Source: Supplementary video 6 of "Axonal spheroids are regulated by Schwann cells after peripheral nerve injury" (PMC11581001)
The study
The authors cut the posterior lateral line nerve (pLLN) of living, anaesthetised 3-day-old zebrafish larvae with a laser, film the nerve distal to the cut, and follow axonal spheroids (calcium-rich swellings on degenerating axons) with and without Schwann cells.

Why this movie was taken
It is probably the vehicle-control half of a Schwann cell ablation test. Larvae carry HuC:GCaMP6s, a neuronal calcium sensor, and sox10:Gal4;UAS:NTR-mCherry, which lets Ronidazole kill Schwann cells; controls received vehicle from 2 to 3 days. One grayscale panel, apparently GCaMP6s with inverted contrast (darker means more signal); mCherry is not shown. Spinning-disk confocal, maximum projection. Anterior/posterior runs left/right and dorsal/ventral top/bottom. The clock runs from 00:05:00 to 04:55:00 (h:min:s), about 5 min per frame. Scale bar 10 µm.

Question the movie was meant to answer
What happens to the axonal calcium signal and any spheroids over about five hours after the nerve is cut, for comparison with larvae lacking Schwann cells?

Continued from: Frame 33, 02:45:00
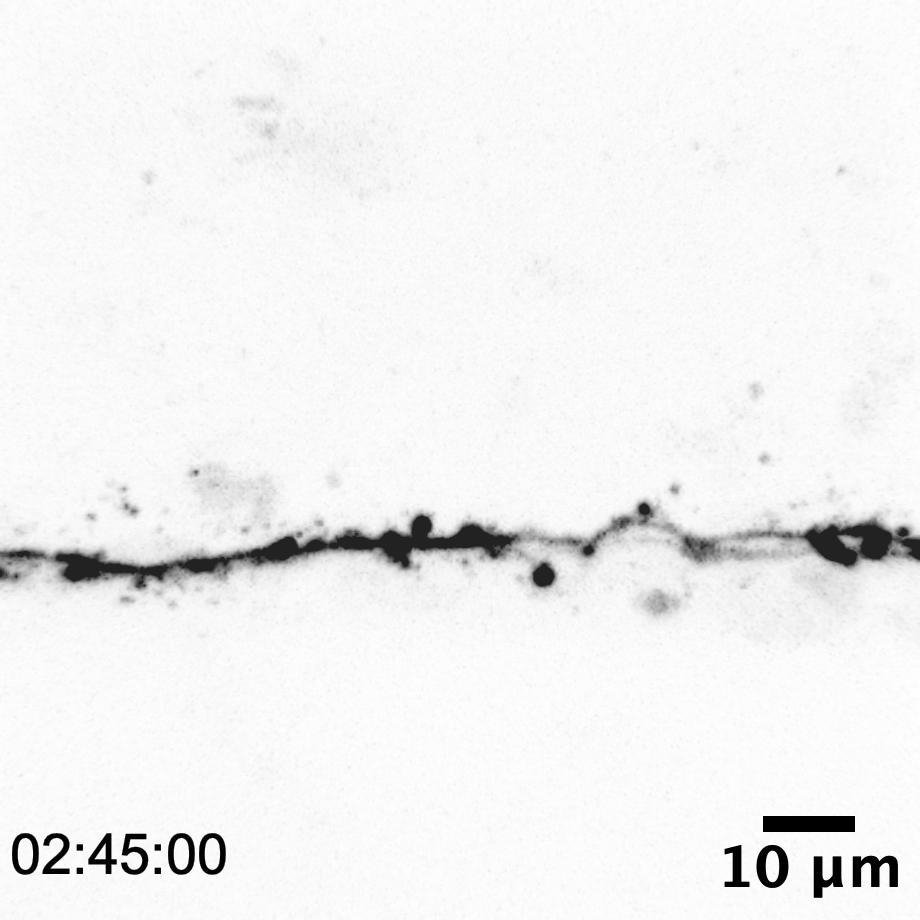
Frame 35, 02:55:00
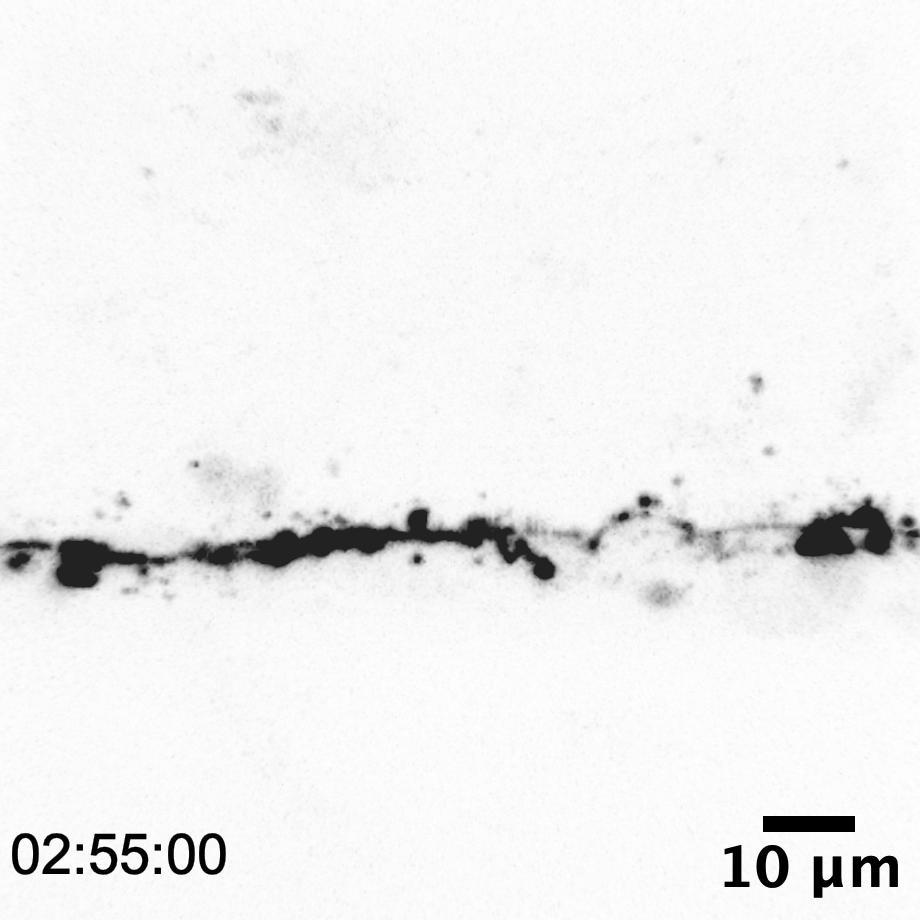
The fourth set of axons passes from calcium loading into breakup, as the thickening at 02:45 suggested. Through 02:50 GCaMP6s still builds along a nearly smooth anterior cable. By 02:55 that cable has drawn into a two-lobed swelling about 5 µm across, with a thin, weakly labelled neck just posterior to it, while the middle stretch thickens into a lumpy mass. Swelling beside thinning fits axoplasm moving into the spheroid, though local leakage from the neck would also pale it. The middle stretch probably lags behind, not yet fully separated.

Beyond the bend, one of the two pale strands dissolves into haze and the other persists faintly, so breakup there does not require saturating GCaMP6s. The posterior bodies grow into a bulky cluster.

The isolated ventral spheroid gains a knotted link to the nerve, faint at 02:50 and strong by 02:55. It may have stayed attached by a dim neck that now loads calcium, supporting that earlier idea, but a newly swelling neighbour could simply have reached it.

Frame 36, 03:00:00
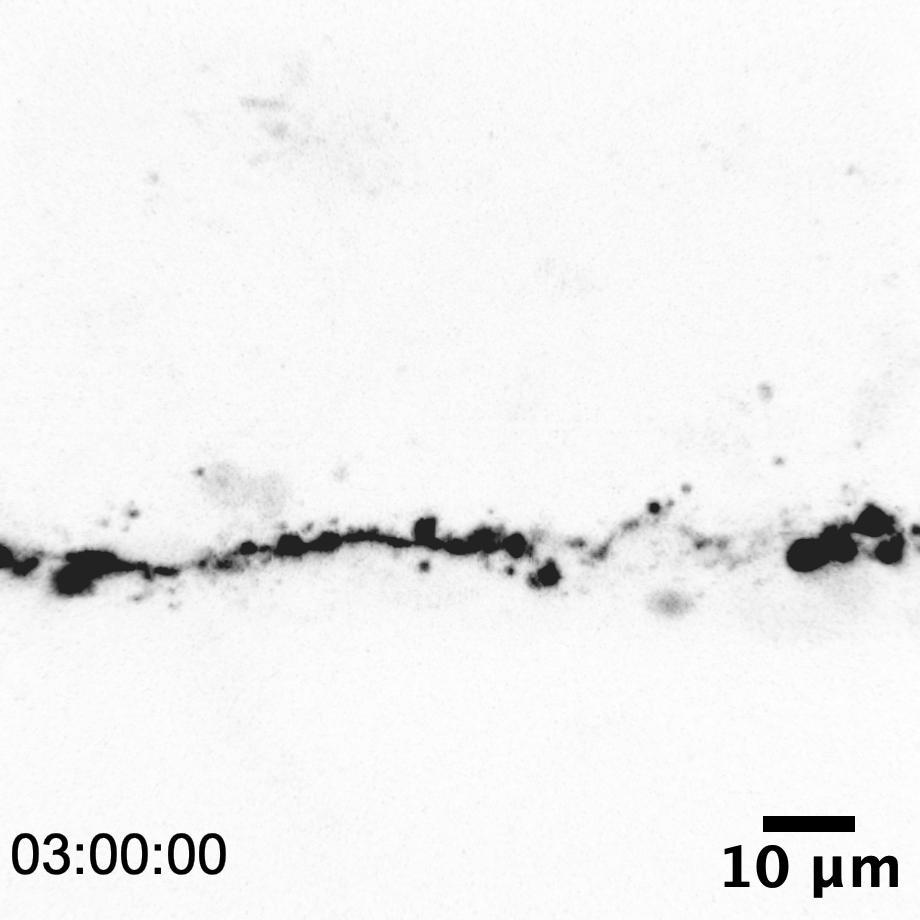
The fourth set of axons continues to break up, and the middle stretch, which had lagged, now follows the anterior one. Its lumpy mass collapses within five minutes to beads about 2–3 µm across joined by a thin strand. No swelling nearby enlarges to match, and the two-lobed anterior spheroid flattens rather than grows. Leakage of GCaMP6s through ruptured membrane, or falling calcium, therefore probably explains more of this thinning than axoplasm drawn into spheroids, although saturation hides true volumes.

Just posterior to the anterior spheroid, the pale neck becomes a short dark segment, a gap and scattered specks, so it has probably severed. The knotted link to the ventral spheroid also disappears, leaving the spheroid and a few beads apart from the nerve; whether the link was a neck or a neighbouring swelling remains open.

Beyond the bend, the last pale strand gives way to haze and specks, while the posterior cluster resolves into rounder bodies. The strand in the middle stretch may still hold intact axons.

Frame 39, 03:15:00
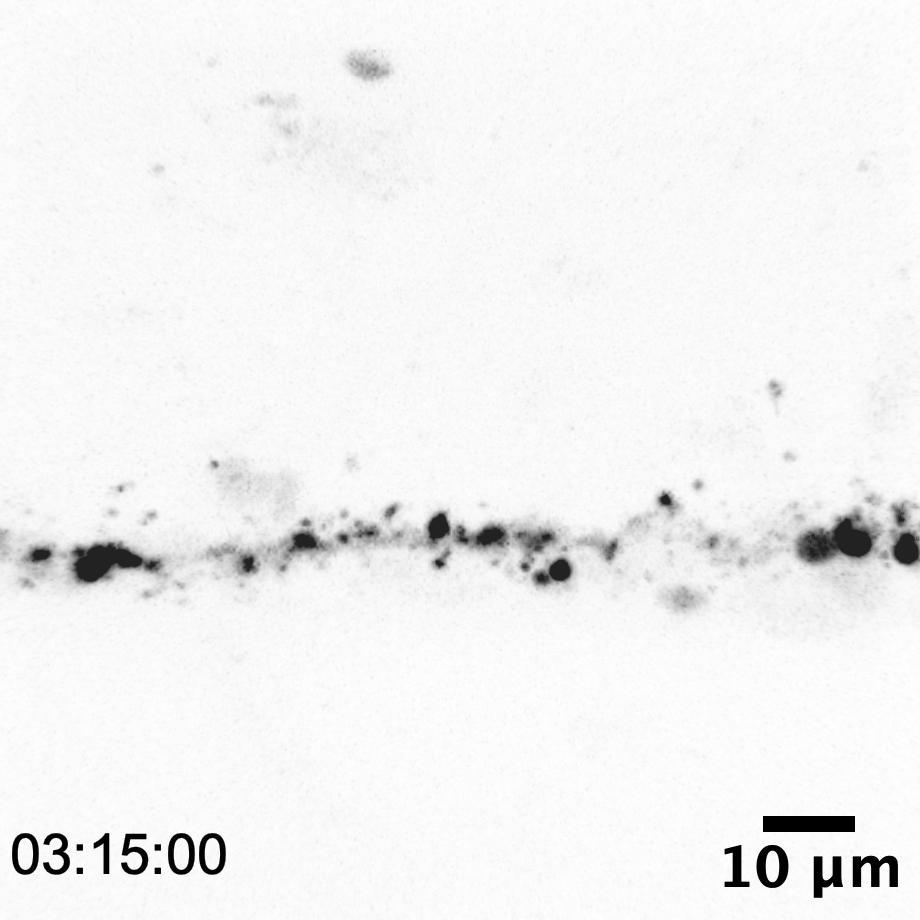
The last continuous strand of the fourth set of axons now fragments. The middle stretch keeps a beaded but unbroken thread high in GCaMP6s through 03:10, then by 03:15 breaks into separate beads, mostly 1–3 µm across, in pale haze. The 03:00 collapse had therefore left some axons connected for at least ten minutes more. Again no neighbouring spheroid visibly grows to match, which fits severing and leakage of axoplasm better than its transfer into swellings. Anteriorly, the severed neck opens into a wider gap by 03:05.

The remnants round up as they lose their connections. The ventral spheroid becomes a smooth sphere, and the anterior spheroid shrinks by 03:05, then holds. In the posterior cluster one body pales by 03:10 yet keeps its outline beside saturated neighbours, suggesting slow leakage or falling calcium rather than abrupt rupture. Spheroids may thus be lost in more than one way.

No strand is now traceable, but low-calcium axons hid in similar haze at 02:30, so complete fragmentation remains unproven.

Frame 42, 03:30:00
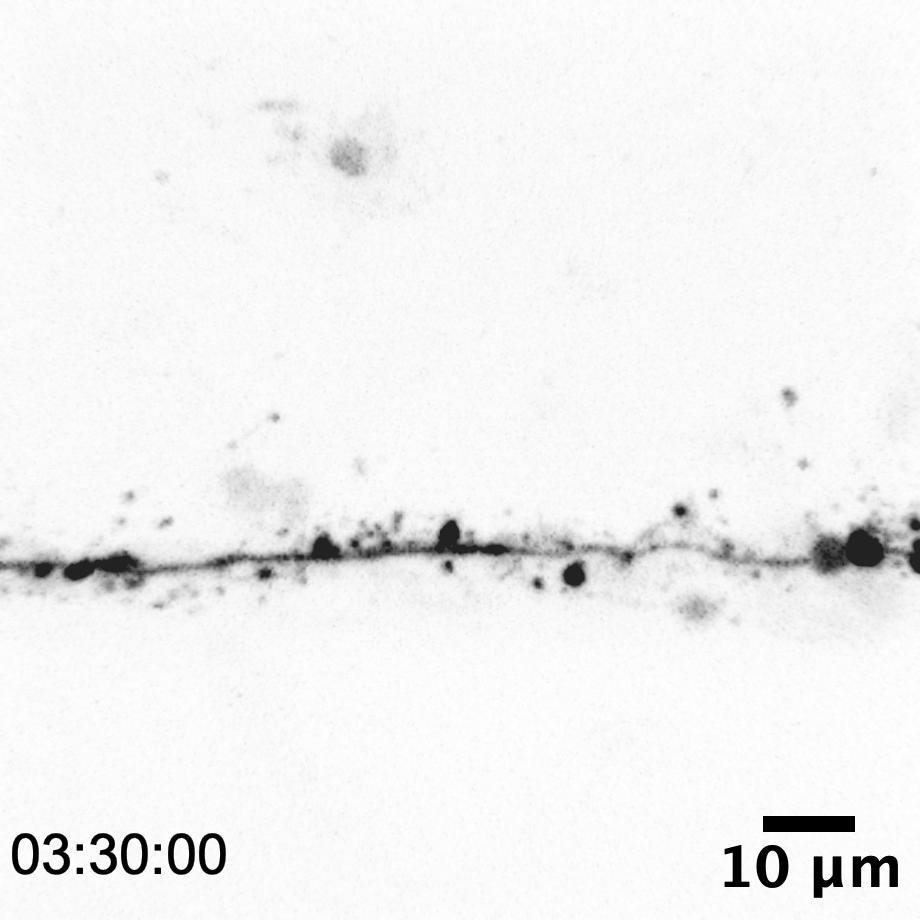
A fifth set of axons, thinner than the earlier ones, now loads calcium, so the haze at 03:15 again concealed intact axons. GCaMP6s first outlines a faint line by 03:20, runs smoothly through the anterior and middle stretches by 03:25, and by 03:30 continues weakly across the bend to the posterior cluster. The gradual rise fits slow leak or failing pumps. The thinness suggests that few axons remain, though others may still be dim. A dark segment just posterior to the dorsal mid-nerve spheroid may be early swelling.

Older remnants keep being lost individually. The large anterior spheroid collapses to smaller bodies between 03:20 and 03:25, and one companion of the ventral spheroid is gone by 03:30, while that spheroid itself has now lasted about 70 minutes. The pale posterior body still keeps its outline.

Far dorsally, a faint patch moves about 8 µm toward the nerve by 03:20, then slows. It could be a phagocyte carrying labelled debris, but its identity is unmarked.

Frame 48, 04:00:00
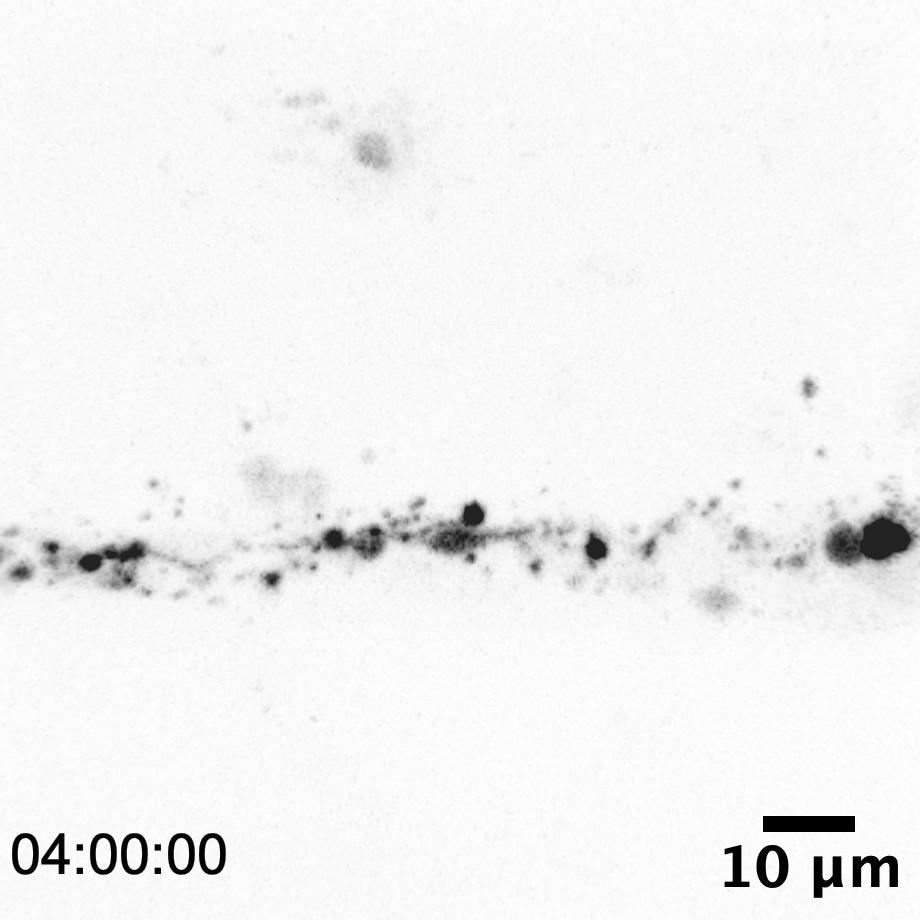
The fifth set of axons breaks up within about ten minutes, and no new calcium surge follows by 04:00, which suggests few loadable axons remain here. At 03:35 the strand still runs through the anterior and middle stretches but has paled across the bend; by 03:40 it has gathered into two elongated swellings, one beneath the dorsal mid-nerve spheroid, with gaps beside them. Axoplasm drawn into the swellings could explain this.

These swellings fade from 03:45 into granular patches that roughly keep their outlines. That fits slow leakage or falling calcium, as in the pale posterior body, rather than sudden rupture; the granularity could also mean internal fragmentation, perhaps after engulfment. The dorsal, ventral and large posterior spheroids stay saturated, the ventral one now for about 100 minutes.

Thin, faint segments persist anteriorly and mid-nerve, so some intact axons may remain. The far dorsal patch now moves only with the whole field, giving no further support for a migrating phagocyte.

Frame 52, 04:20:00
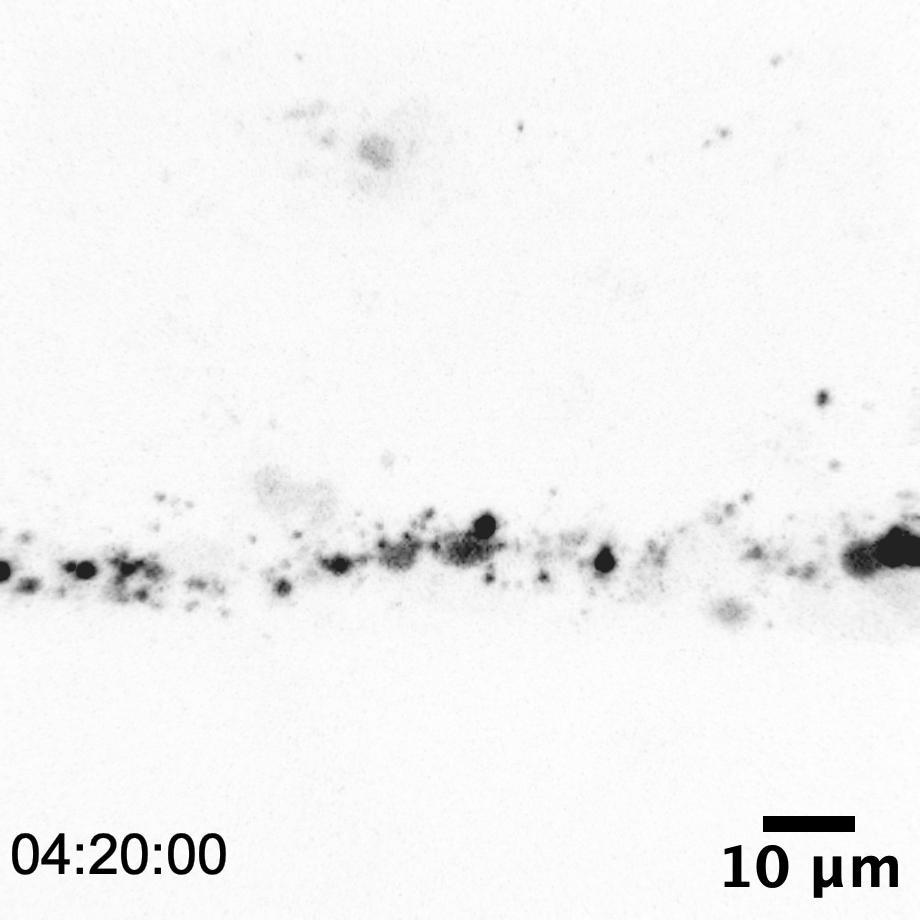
The nerve is shifting from breakup to slow breakdown of its remnants, with no new axon set loading calcium. Earlier surges peaked roughly 30 to 45 minutes apart, and the last thin strand peaked at 03:30–03:35, so the quiet spell since then is already as long as any earlier gap. It strengthens the idea that few loadable axons remain here.

The thin segments I thought might be intact are lost without a visible GCaMP6s rise: the anterior one by 04:05, the mid-nerve one gradually by 04:15. They may have been leftover fragments or axons too dim to follow. No continuous axon can now be traced, though silent axons have reappeared before.

By 04:15 the two granular mid-nerve patches are separate, rounded bodies about 4 µm across, and an anterior dark segment crumbles into smaller beads. Compaction inside a phagocyte would fit, but so would membrane retraction of fragments. With Schwann cells probably gone, a leukocyte or skin cell is the likelier candidate: in other lateral line work leukocytes do most of the clearing and contact degenerating axons more often when glia are missing, with skin cells suggested as a backup (PMC3780720). No engulfing cell is labelled here. The dorsal, ventral and large posterior spheroids remain saturated, the ventral one for about two hours, so final loss remains highly uneven.

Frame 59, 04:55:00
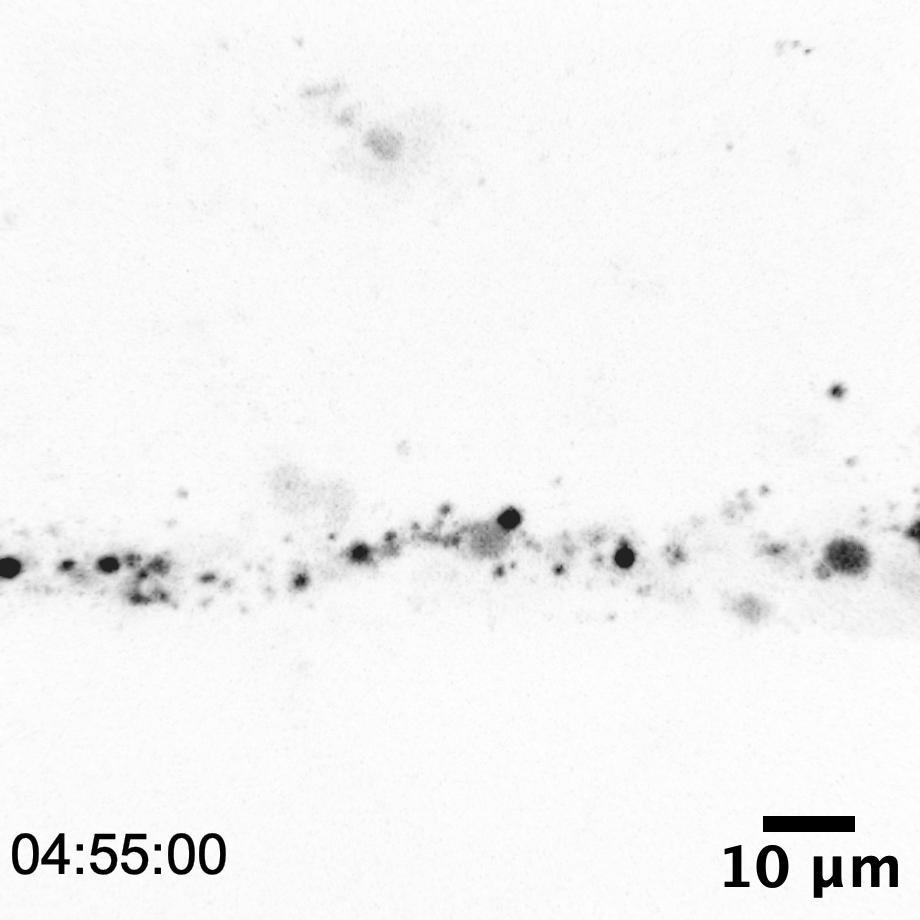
The nerve's remnants keep breaking down piecemeal. No continuous strand reappears, and no new calcium surge has come in the 80 minutes or more since the last strand peaked, so any axons still intact here are probably few or silent.

Mid-nerve, the two granular bodies part ways. By 04:40 the posterior one has paled into a smooth round body about 5 µm across, while the anterior one still holds its outline; by 04:45 the anterior one is gone, leaving small beads. The study calls fading without a change of shape uniform disappearance, and reports more of it when Schwann cells are missing; the paling body fits that pattern so far. Leaking reporter or falling calcium would explain it. Engulfment would too, because acid in a phagosome dims GCaMP6s, but no phagocyte is labelled.

The saturated posterior body draws away from the paler one beside it from 04:25 and is nearly lost at the field edge by 04:30, so its fate is unknown. The paler body rounds into a separate, granular sphere. The dorsal and ventral spheroids remain saturated, the ventral one after more than two and a half hours, so some fragments probably stay sealed and uncleared even though Schwann cells are probably missing.

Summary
Axons cut from their cell bodies can stay intact for a while, then lose control of calcium, swell and fragment. In other work, NMNAT2 loss and SARM1-driven NAD+ depletion underlie this, with ATP loss, then calcium entry, then membrane failure (PMC8612704). This larva is most likely the Ronidazole-treated one, so its Schwann cells should be largely missing. GCaMP6s in the distal nerve was high at 00:05, fell by 00:10 and stayed low until 00:55, while the nerve remained continuous. Calcium then surged by 01:00, and spheroids appeared by 01:05. Further high-calcium strands emerged around 01:40, 02:15, 02:40–02:50 and 03:30, and each beaded or swelled within minutes. The simplest reading is that groups of axons failed in turn, with later ones hidden at low calcium among debris; single axons were not resolved. Many spheroids vanished within 5–20 minutes, probably by rupture or leakage, some faded without changing shape, and a few lasted for hours. After 03:40 no new surge came and remnants broke down piecemeal. At 04:55 only separate bodies and haze remain, though silent intact axons cannot be excluded.

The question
After an initial fall, axonal calcium stays low for about 45 minutes, then rises in about five episodes, each followed by spheroids or beading; fragmentation looks nearly complete by 04:55. Key frames are 00:05–00:10 (fall), 00:55–01:05 (first surge and spheroids), 01:40–01:55, 02:15–02:30, 02:40–03:15 and 03:20–03:40 (later episodes), and 04:40–04:55 (fading and end state). The vehicle-treated partner, with Schwann cells, also shows an early fall, later strands loading among earlier beads, and fragmentation within five hours, so Schwann cells are not needed for any of these. In that larva, however, the axons end as many small bodies: about 30–40 from 03:20 onward, against roughly 12–20 here. This agrees with the authors' claim that spheroids break down into smaller persistent pieces when Schwann cells are present, and with earlier work finding fewer fragments, but unchanged timing, without them (PMC3780720). It is one nerve of each kind, with different brightness and probably different axon numbers, so the movie answers the descriptive part clearly and the comparison only suggestively. Faster loss of spheroids here is not clear, since a few persist to the end. Schwann cell loss is not shown and the treatment is inferred. Saturated signal, five-minute sampling and drift also limit spheroid volumes, lifetimes and counts.

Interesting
1. Calcium episodes peak about 30–45 minutes apart. Axon subtypes or calibres could differ in NAD+ reserve, or one group's collapse could trigger the next. In other work fragmentation timing varies widely between neighbouring lateral line axons (PMC3780720). The succession is clear, but its regularity is uncertain from one nerve, and the vehicle-treated nerve shows less separated episodes. Sparse single-axon labelling, repeated larvae and SARM1 loss would test this.

2. The nerve and the beaded process dorsal to it were high, low and high together at 00:05, 00:10 and 01:00. They may share an injury signal, firing or a common axonal origin. Confidence is low to moderate. Second-scale imaging, uncut controls, tetrodotoxin and tracing of the process would separate these.

3. Spheroids have unequal fates: the ventral one stays saturated for over two and a half hours, while others vanish abruptly or become pale, granular bodies that fade in place. Some may stay sealed while others rupture, leak or enter acidic phagosomes of leukocytes or skin cells. The difference is clear; the causes are guesses. A calcium-insensitive axonal label, a membrane-integrity dye, and leukocyte, skin and phagosome markers would help.

